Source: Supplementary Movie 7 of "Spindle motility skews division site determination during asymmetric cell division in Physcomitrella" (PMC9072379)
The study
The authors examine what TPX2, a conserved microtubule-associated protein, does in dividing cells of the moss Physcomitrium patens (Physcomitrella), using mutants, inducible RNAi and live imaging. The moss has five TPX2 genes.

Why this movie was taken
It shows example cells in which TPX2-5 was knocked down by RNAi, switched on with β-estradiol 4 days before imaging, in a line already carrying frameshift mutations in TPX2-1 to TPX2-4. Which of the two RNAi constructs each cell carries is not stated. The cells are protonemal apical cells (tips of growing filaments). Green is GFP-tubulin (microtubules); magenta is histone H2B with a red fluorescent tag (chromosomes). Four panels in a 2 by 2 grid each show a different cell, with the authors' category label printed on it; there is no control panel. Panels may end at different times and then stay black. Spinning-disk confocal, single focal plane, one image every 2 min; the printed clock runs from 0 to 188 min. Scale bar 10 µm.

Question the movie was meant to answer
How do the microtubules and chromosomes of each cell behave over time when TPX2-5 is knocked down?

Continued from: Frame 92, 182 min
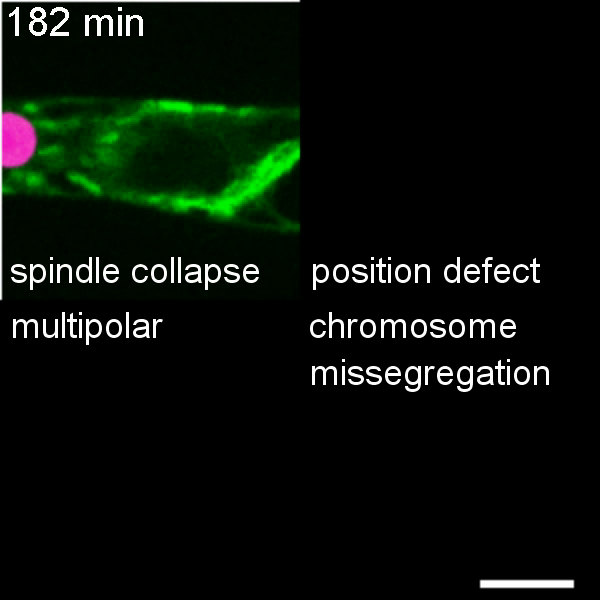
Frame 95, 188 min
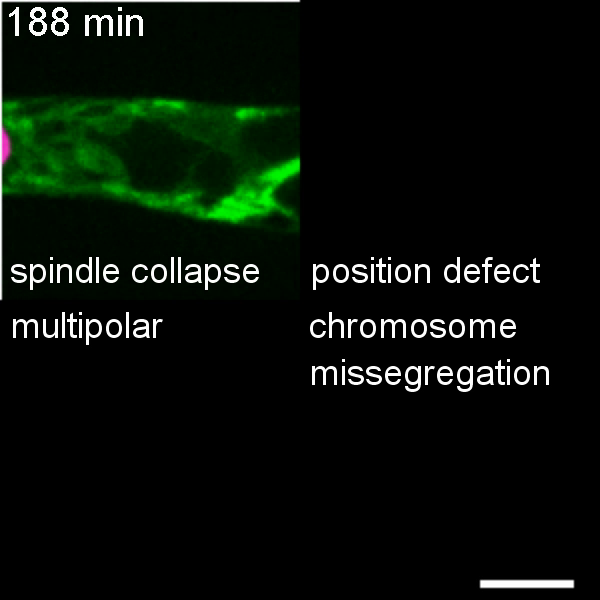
The "spindle collapse" cell is dismantling its phragmoplast-like ring and rebuilding an interphase microtubule network. Tubulin along the side walls thins and breaks into separate patches, while a fine cytoplasmic mesh spreads between the array and the nucleus, probably using the released tubulin. The oblique band on the vacuole side persists but frays and concentrates toward one side wall, so disassembly is uneven.

The area inside the ring now looks like rounded compartments separated by faint tubulin-containing strands. These are probably small vacuoles in cytoplasm, as in the "multipolar" cell, where strand-crossed spaces also opened once its phragmoplast had cleared. Vacuoles moving in may therefore add to the emptiness that outward microtubule turnover began.

The nucleus withdraws another 3 µm at about 0.5 µm/min, roughly half its earlier speed, and stays smooth and round, probably still carried by cytoplasmic microtubules. The recording ends with no visible chromatin near the array and no confirmed partition. This cell therefore left mitosis without visible ordered segregation of its whole chromosome set, and whether it divided remains unresolved.

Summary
Moss tip cells divide without centrosomes: microtubules must capture chromosomes, form two poles, then build a phragmoplast between the daughter sets. With little TPX2 left, three cells condensed their chromosomes by 2-4 min and the fourth by about 6 min, but their spindles were poorly organised or anchored and slow. In the paper's TPX2-tagged tip cells the spindle gives way to a midzone array about 10 min after envelope breakdown. Here anaphase took roughly 20 min in the "multipolar" cell, 27 in the "missegregation" cell and 60 in the "position defect" cell. The "multipolar" cell lost a transient single pole, scattered its chromosomes at 24 min and formed two masses by 26 min. The "missegregation" cell entered anaphase at 28-30 min with unaligned chromosomes. Both then built phragmoplasts that expanded to the side walls. The "position defect" spindle wandered and divided its chromosomes at 62-66 min on a nearly transverse axis. Its phragmoplast began to dismantle after 76 min, still 2-3 µm short of both side walls, and its daughter nuclei closed to near contact by about 102 min. The "spindle collapse" cell lost bipolarity by 30 min and shuffled condensed chromosomes for about 100 min more, probably under checkpoint arrest. At 136-142 min a few chromosomes parted around a local array that became a phragmoplast-like mass, and its chromatin rounded up by 158 min. Spindle organisation thus failed more than late microtubule assembly did.

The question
The movie answers this partly. It clearly shows varied outcomes: a one-sided aster with loose chromosomes (30 min) and scattered condensed chromosomes (110 min) after collapse; a drifting, rotating array with delayed anaphase (30-72 min); and segregation with laggards (30-34 min). Dense phragmoplasts still form (30, 66 min), though not all span the cell. Multipolarity is less convincing: one pole, then bundles in several directions at 20 min and disorder at 24 min, never several stable poles. Unequal inheritance is also unproven, since sets and strays leave the single focal plane. Without a control panel, knockdown measurements or cell counts, these selected cells cannot show that TPX2-5 loss causes each defect, or how often.

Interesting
1. The "spindle collapse" cell builds a phragmoplast-like array although only a few chromosomes part around it (136-170 min); the array then clears into a ring, probably seen obliquely. In the paper's TPX2-5 mutant bud cell (Supplementary Movie 6), chromosomes also scatter after collapse, and a similar array forms to one side of them. Mitotic exit may thus promote microtubule assembly around a fragment of a spindle, with little TPX2, perhaps through augmin and γ-tubulin. Confidence: moderate. Test: image midzone, cell-plate and γ-tubulin markers in 3D, and deplete augmin.

2. The same cell's chromosomes decondense (150-158 min) after more than two hours with most undivided, suggesting checkpoint slippage and possibly a polyploid product. The mutant bud cell ends with one large nucleus and a smaller body, which fits. Confidence: moderate for exit, low for the product here. Test: follow cyclin B and checkpoint reporters, inhibit the checkpoint, and measure DNA content.

3. The "position defect" daughter nuclei close from about 16 to 8 µm apart after a phragmoplast that was not seen to span the cell (76-110 min). Cytokinesis probably failed, leaving a binucleate cell; in kinetochore-depleted moss, nuclei moving without a plate's restraint mark such failure [PMC6433463]. An unlabelled plate is still possible. Confidence: high for the approach, moderate for failure. Test: use membrane and callose dyes, and disrupt microtubules or nuclear-transport kinesins after telophase.

